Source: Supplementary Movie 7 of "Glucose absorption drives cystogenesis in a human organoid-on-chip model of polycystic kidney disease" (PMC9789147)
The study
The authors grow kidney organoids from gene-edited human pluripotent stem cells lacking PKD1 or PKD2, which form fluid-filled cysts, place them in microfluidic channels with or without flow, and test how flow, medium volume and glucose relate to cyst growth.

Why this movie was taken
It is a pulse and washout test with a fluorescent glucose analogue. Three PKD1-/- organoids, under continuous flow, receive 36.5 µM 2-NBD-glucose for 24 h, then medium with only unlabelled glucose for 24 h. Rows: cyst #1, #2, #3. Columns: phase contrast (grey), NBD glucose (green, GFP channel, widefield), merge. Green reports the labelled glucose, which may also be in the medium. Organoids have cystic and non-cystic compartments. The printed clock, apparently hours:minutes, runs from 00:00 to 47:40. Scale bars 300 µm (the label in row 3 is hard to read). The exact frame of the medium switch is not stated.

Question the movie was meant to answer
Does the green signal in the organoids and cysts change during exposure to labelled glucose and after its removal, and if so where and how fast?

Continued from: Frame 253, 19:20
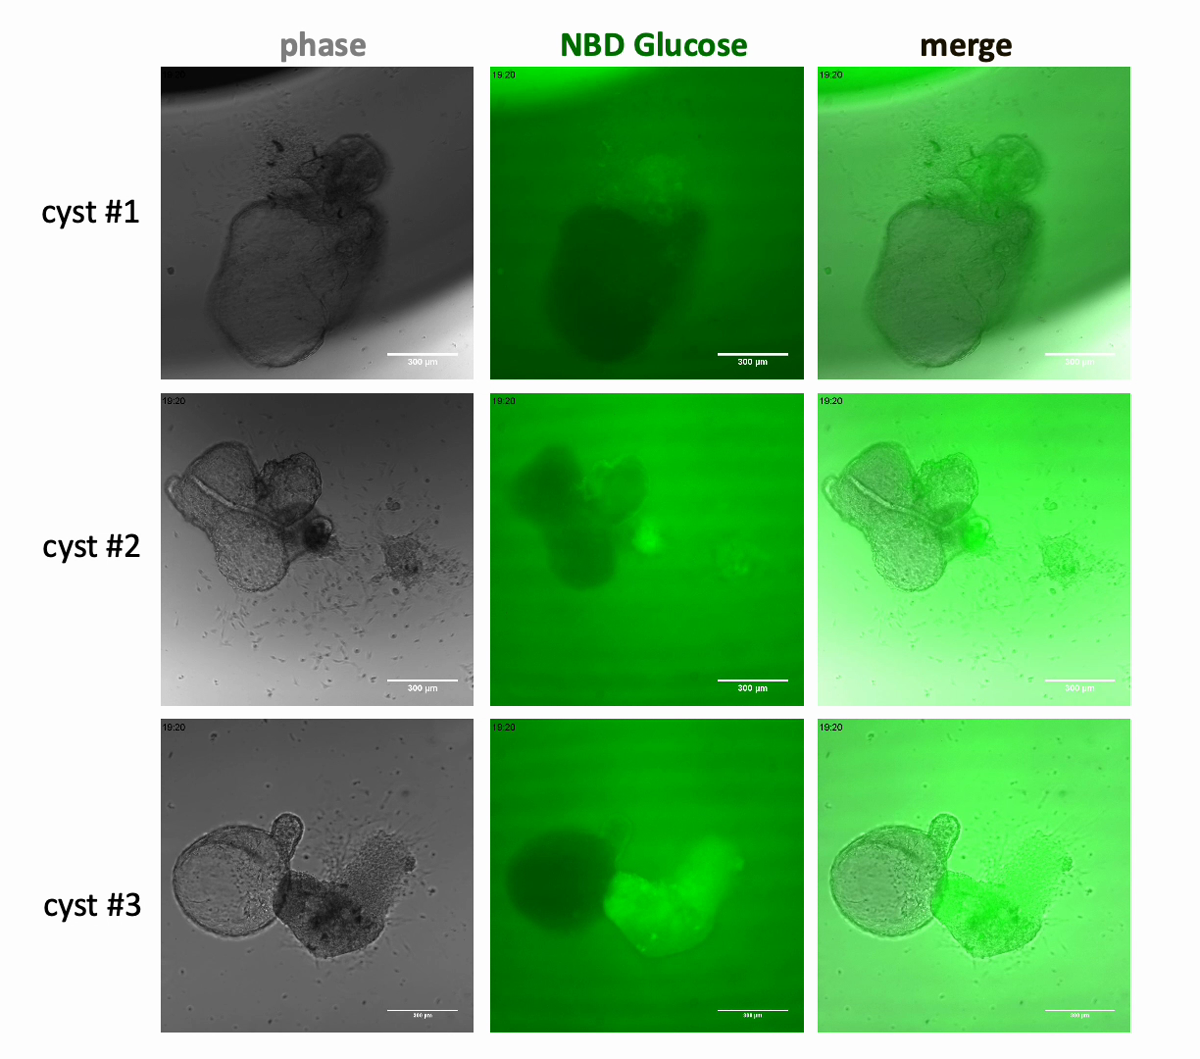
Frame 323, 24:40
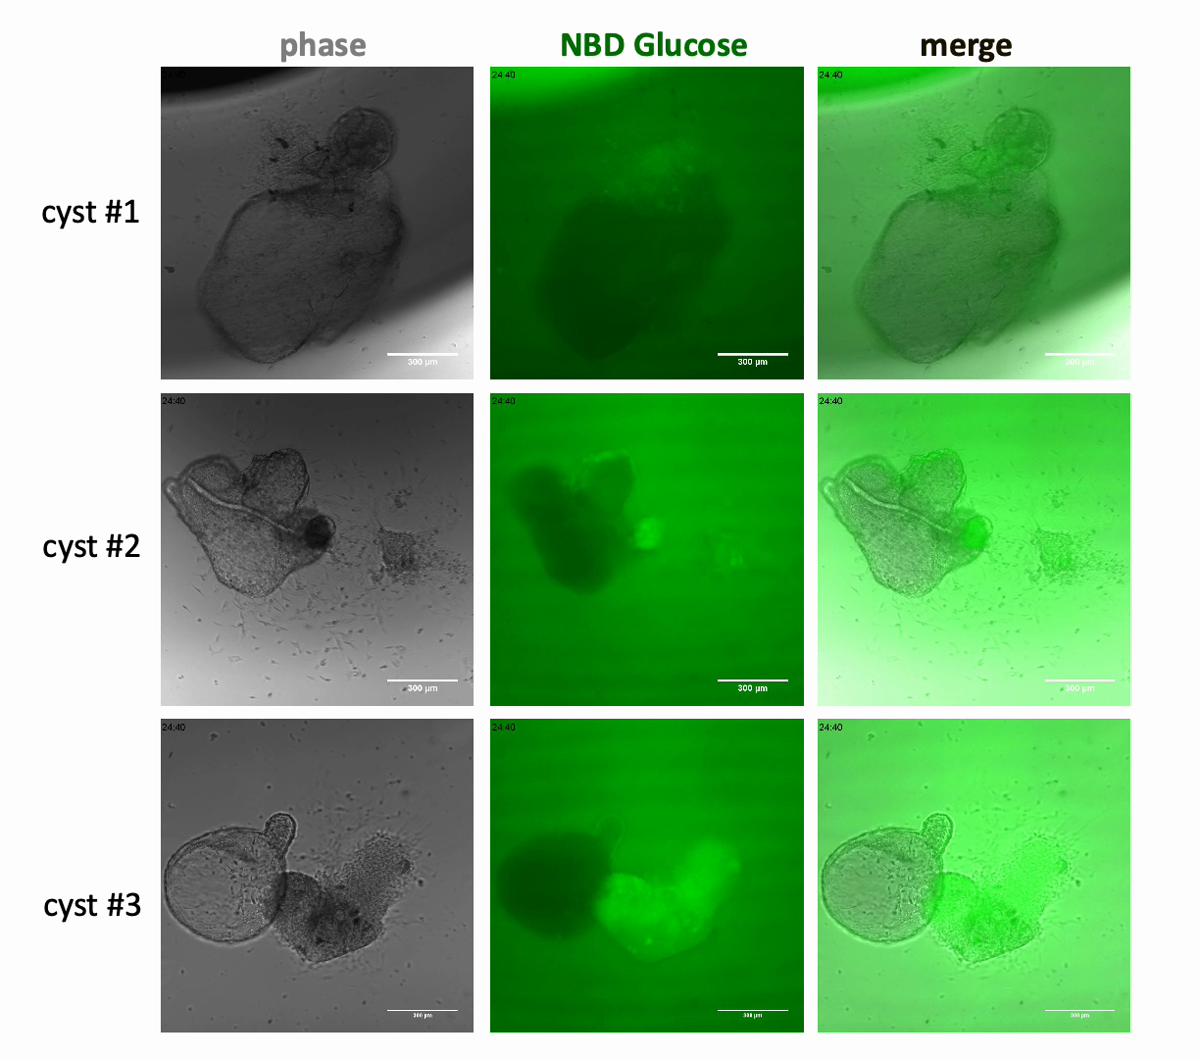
The cysts of #1 and #3 keep gaining fluid through the end of the nominal pulse. Cyst #1 broadens and pushes against its non-cystic part, while the main cyst of #3 widens clearly and keeps its small bud, so drainage from that bud is unlikely to explain the growth. Cyst #3 still appears darker than the medium, but its signal has held at about two-thirds of it for half a day, so its label has levelled off instead of slowly catching up. Dilution by entering fluid, export, or a lower steady level inside could each keep it below the medium.

In #2, the lower lobe rounds out and darkens until about 23:00, then becomes angular, narrower and paler by 24:40. This reversal argues that its earlier fading reflected changing lumen depth rather than label entry. Fluid may be shifting between connected lobes, or the sac may be refilling and partly deflating; rotation could contribute.

The dense tissue of #3 follows the slowly declining medium without gaining on it. The medium remains bright past 24 h, so washout has not visibly arrived, perhaps because of a delivery delay like the one at the start; retention is still untested.

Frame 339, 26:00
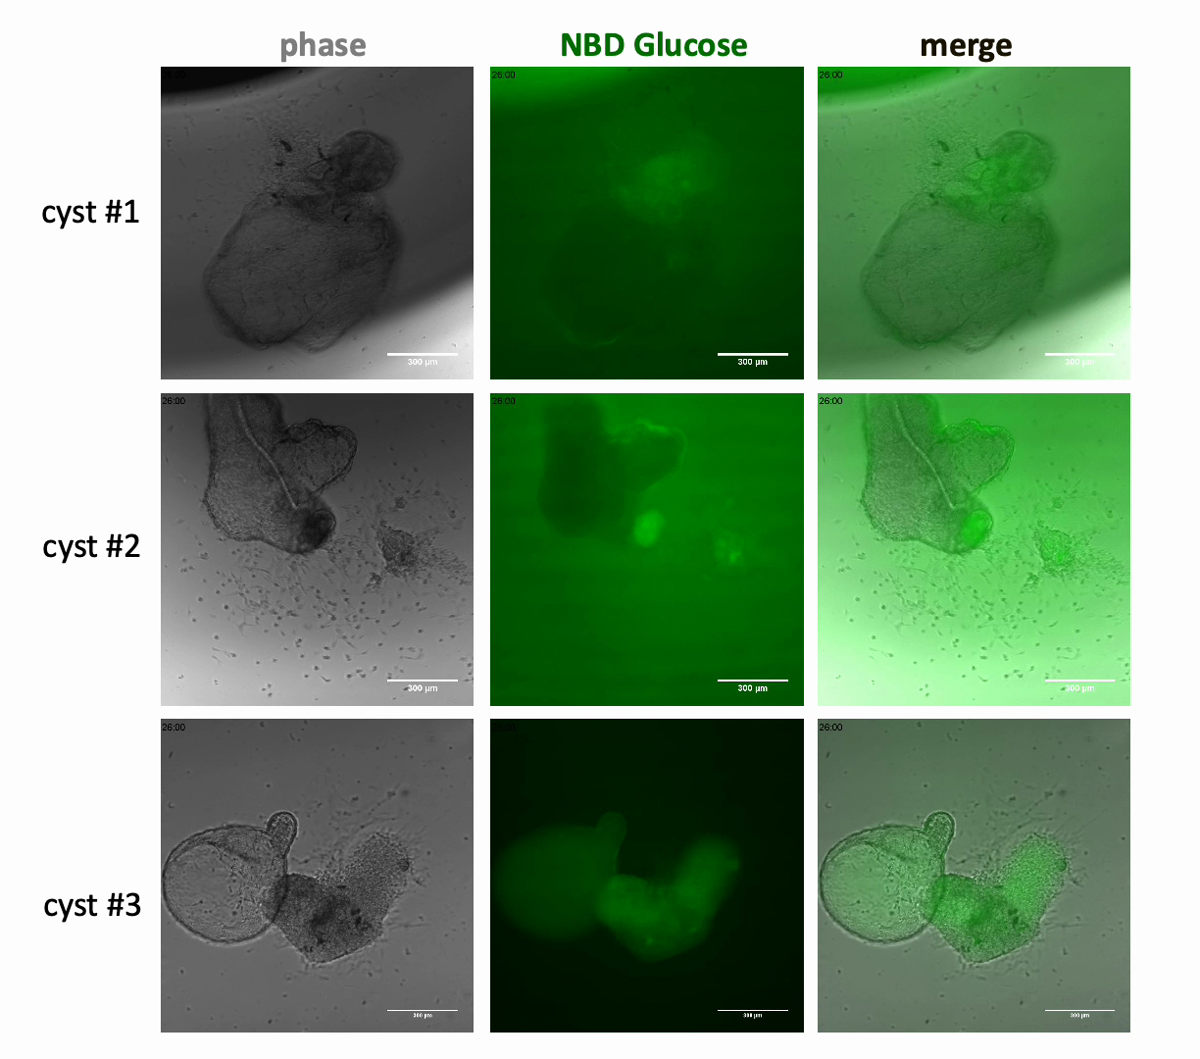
Washout reveals that the main cyst of #3 took up 2-NBD-glucose during the pulse. Its medium dims gradually from about 25:00, then collapses between 25:40 and 26:00, leaving the cyst and its bud glowing above the dark surroundings. Label entering now would have to move against its gradient, so it probably crossed the wall earlier and is clearing more slowly than the medium. Before the collapse, a thin bright rim stands out around the bud of #3 and, by 25:40, around the side lobe of #2, so the cyst epithelium itself carries label. Once the medium clears, however, the glow of #3 fills the whole cyst, which favours luminal fluid as well. The dark silhouette had meant less label than the bright medium, not an empty lumen.

The dense tissue of #3 remains brighter than its cyst, fitting cellular accumulation; most of its sudden dimming is the loss of labelled medium above and below it. Medium falls less around #1, whose cyst nearly loses its dark contrast, and around #2, whose cysts stay dark. The cysts of #2 swing on their tether by 25:00 and now reach out of view, and nearby spread cells later look shorter and rounder, possibly retracting or shifting focus.

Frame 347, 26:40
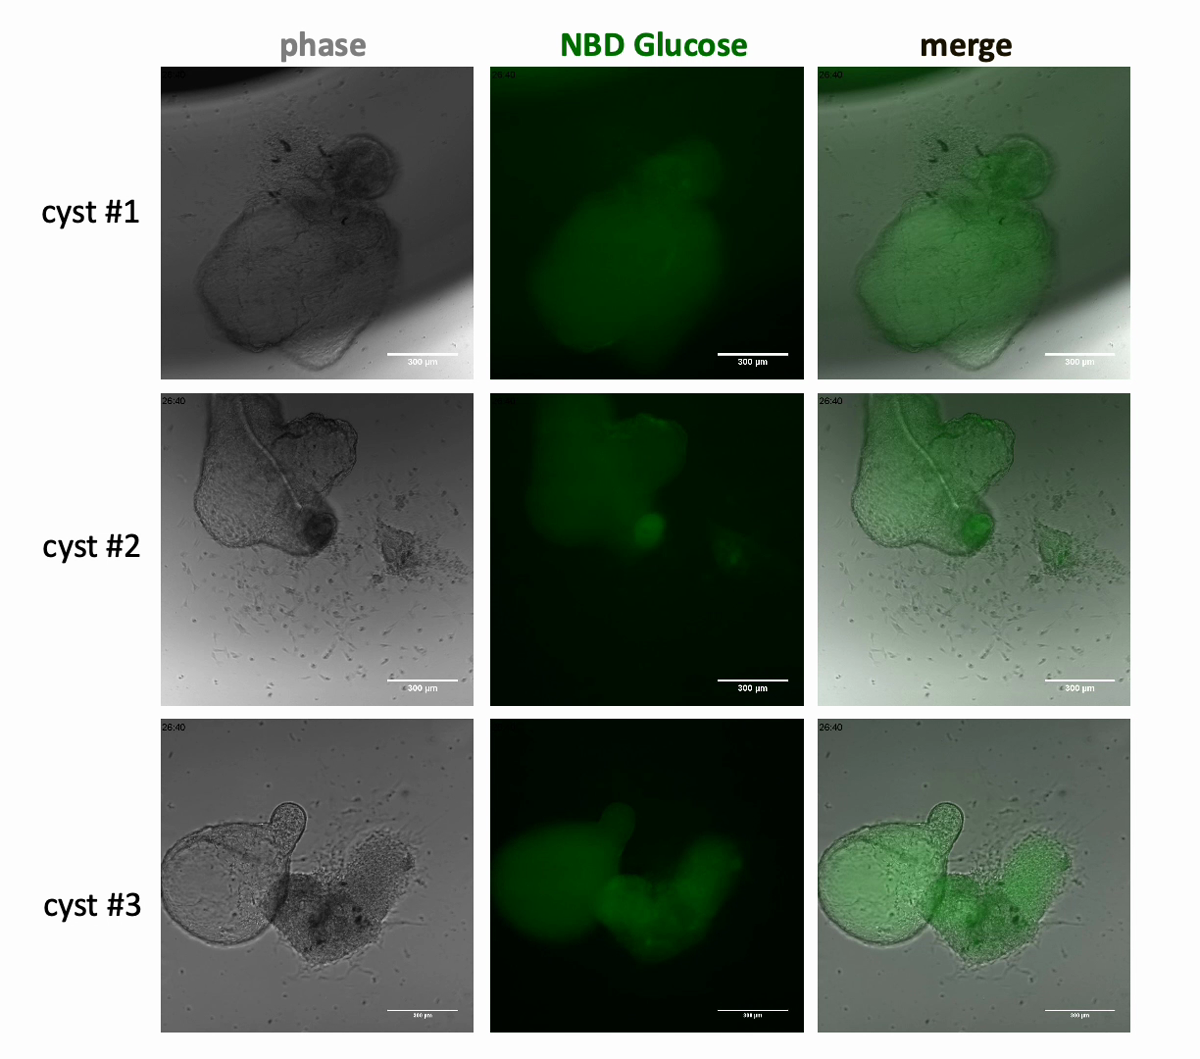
Washout now shows that the main cysts of all three organoids took up 2-NBD-glucose. The medium around #1 and #2 dims by 26:20 and nearly clears by 26:40, so their cysts pass from dark silhouettes, through a near match in which the rim of #2's side lobe stands out, to a diffuse glow. The reversal follows removal of external label and needs no sudden uptake: label that crossed the wall during the pulse is leaving more slowly than the medium. The glow fills the cysts, favouring luminal fluid, with some from the walls.

The dense tissue of #3 dims while its cyst nearly holds, so cellular label is probably partly mobile, through GLUT efflux of unphosphorylated label. The dense knot of #2 stays brighter than its cysts, but in #1 the deep cyst now rivals the non-cystic part, partly because widefield sums signal through its depth.

The lower lobe of #2 rounds slightly, and a thin-walled bulge on cyst #1 protrudes further, probably through refilling or rotation.

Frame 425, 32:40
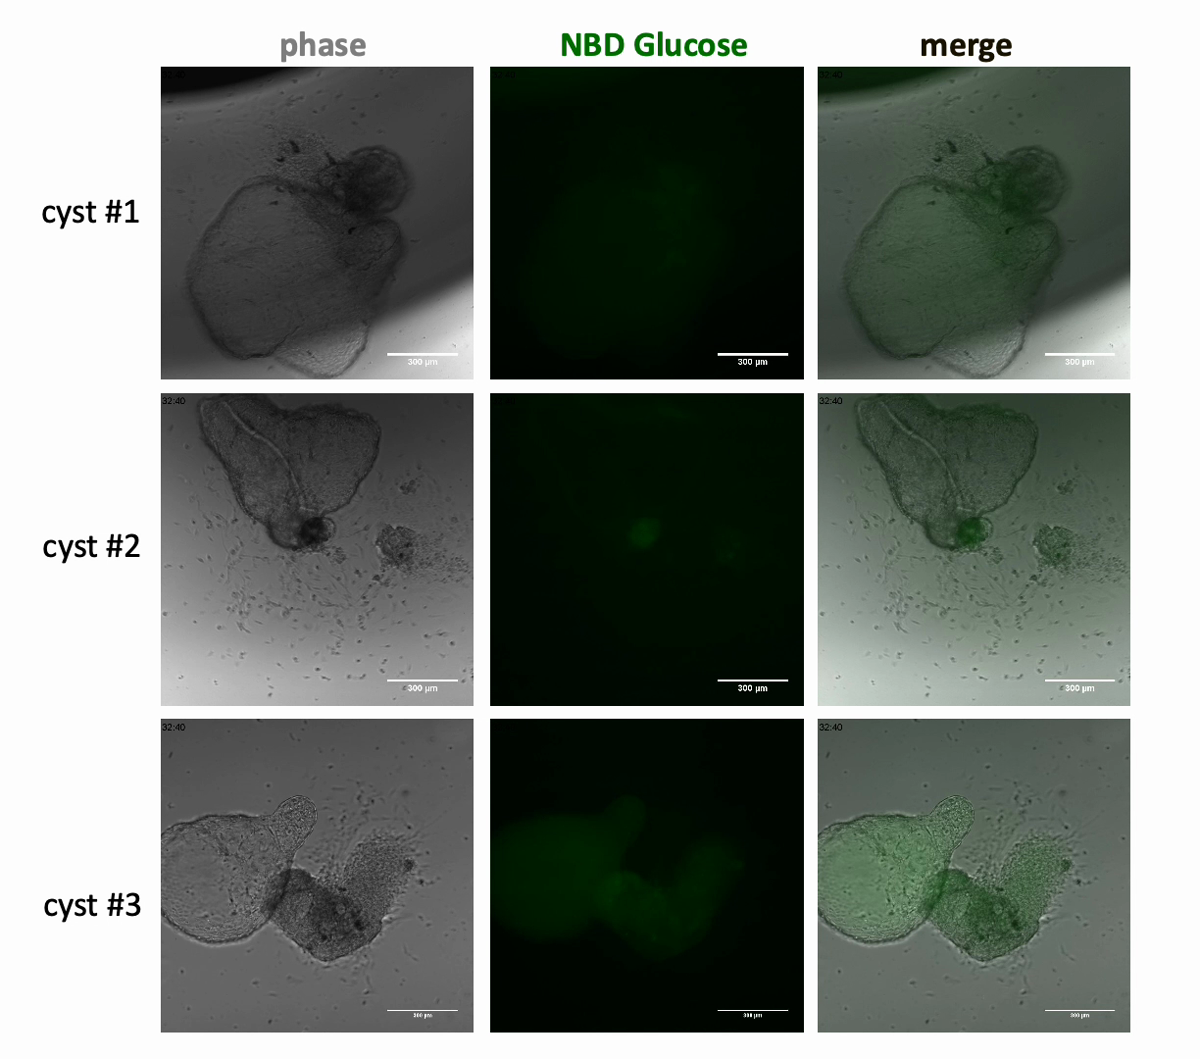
All three organoids are now losing the 2-NBD-glucose they gained during the pulse, at different rates. The glow of cysts #1 and #2 falls by half in about two to four hours; by 32:40 #2 nearly matches the medium, with only the rim of its side lobe standing out, while #1 keeps a weak glow. Cyst #3 and its bud need about six hours to lose half. These cysts stay inflated, so label probably leaves across the wall down its reversed gradient rather than through rupture. Bleaching or dilution may contribute, but bleaching alone would not readily explain such unequal fading.

The dense tissue of #3 dims to about its cyst's level, further evidence that much cellular label is releasable; the knot of #2 outlasts its cysts, fitting stronger retention or autofluorescence there. Exit from #3 within hours is of the same order as its rise during the pulse, which levelled off after about ten hours, so a wall that passes label slowly in both directions can explain much of its behaviour.

Swelling continues. Cyst #3 grows from about 500 to 535 µm in height, and its bud base widens. Cyst #1 spreads upward and its lower thin-walled bulge enlarges until it leaves the view. In #2 the side lobe smooths and expands as the lower lobe narrows, suggesting fluid shifting between lobes, or rotation.

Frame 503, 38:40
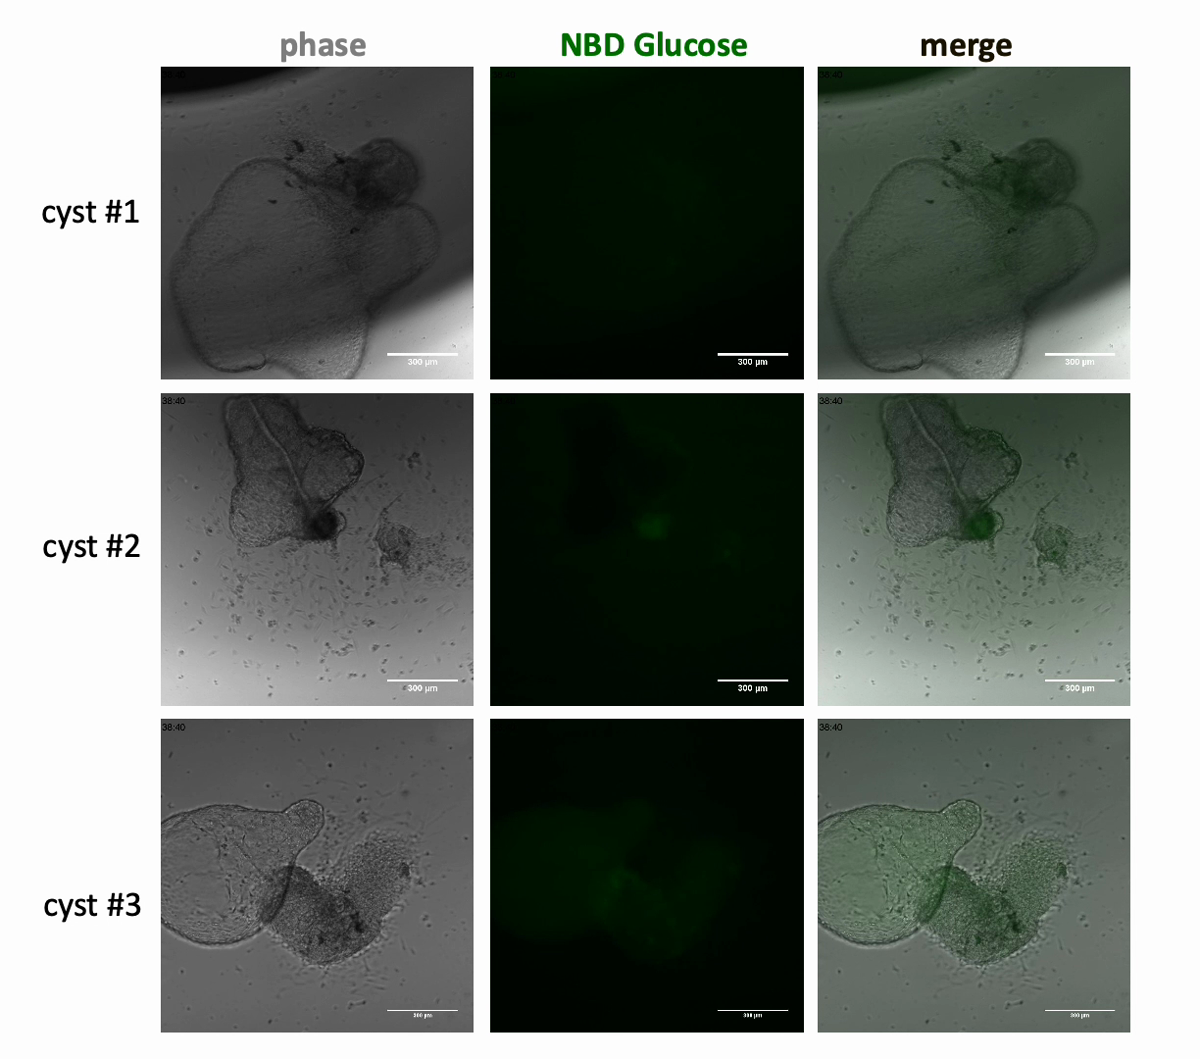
Washout is nearly complete in two cysts, while cyst #3 still releases label slowly. Cyst #2 is again a faint dark silhouette by about 34:40, as at the start, so its lumen probably holds less fluorescence than the residual background. Cyst #1 sinks almost into that background by 38:40. Cyst #3 and its dense tissue keep fading together but stay above the medium; a thicker or less permeable wall, or label feeding out of cells, could explain the lag. The dense knot of #2 stays brightest there and hardly fades after about 33:40, consistent with trapping or autofluorescence.

Fluid handling continues without visible label gain. Cyst #1 expands and its side bulge inflates from about 35:40. Cyst #3 grows further, to nearly 590 µm in height, and its bud opens into a broader, smoother dome.

In #2, the side lobe stays taut until about 36:40, then shrinks and crinkles by 38:40 as the lower lobe broadens. Slack walls suggest lost luminal pressure, through leakage or fluid transfer, more than rotation alone. Since the silhouette returned first, this collapse did not cause label clearance.

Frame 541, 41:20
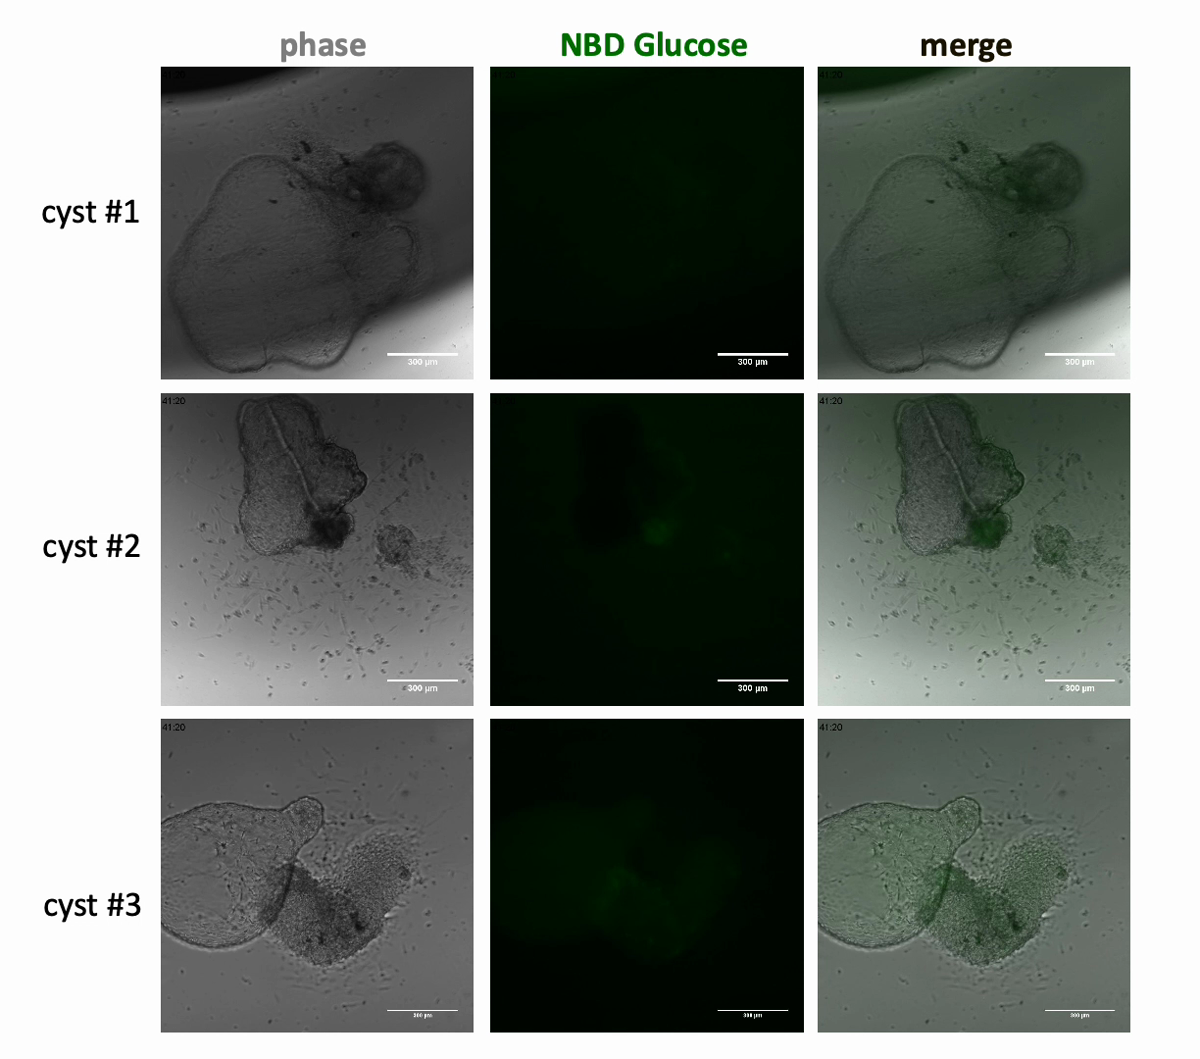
Cyst #1's earlier gain in outline now partly reverses, while cyst #3 keeps its size and, with its dense tissue, loses more of the last 2-NBD-glucose. In #1, the lower margin draws inward from about 39:40, and the side bulge narrows after 40:40. Fluid may be leaking out or moving between lobes, but the non-cystic part also changes shape, so rotation could account for much of this.

In #2, the side lobe stays small and crinkled while the two main lobes smooth into one elongated outline with a sharper dark silhouette. The lobe has therefore not reinflated, and the main lumen still displaces residual background fluorescence. Faint signal over the crumpled lobe and dense knot probably comes from folded or packed epithelium, through retained label or autofluorescence. The neighbouring outgrowth rounds up as its projections shorten, consistent with weakening attachment or contraction.

The bud of #3 narrows again at its neck while the cyst beneath it stays full, so that opening and closing probably reflects local shape or tilt rather than loss of fluid.

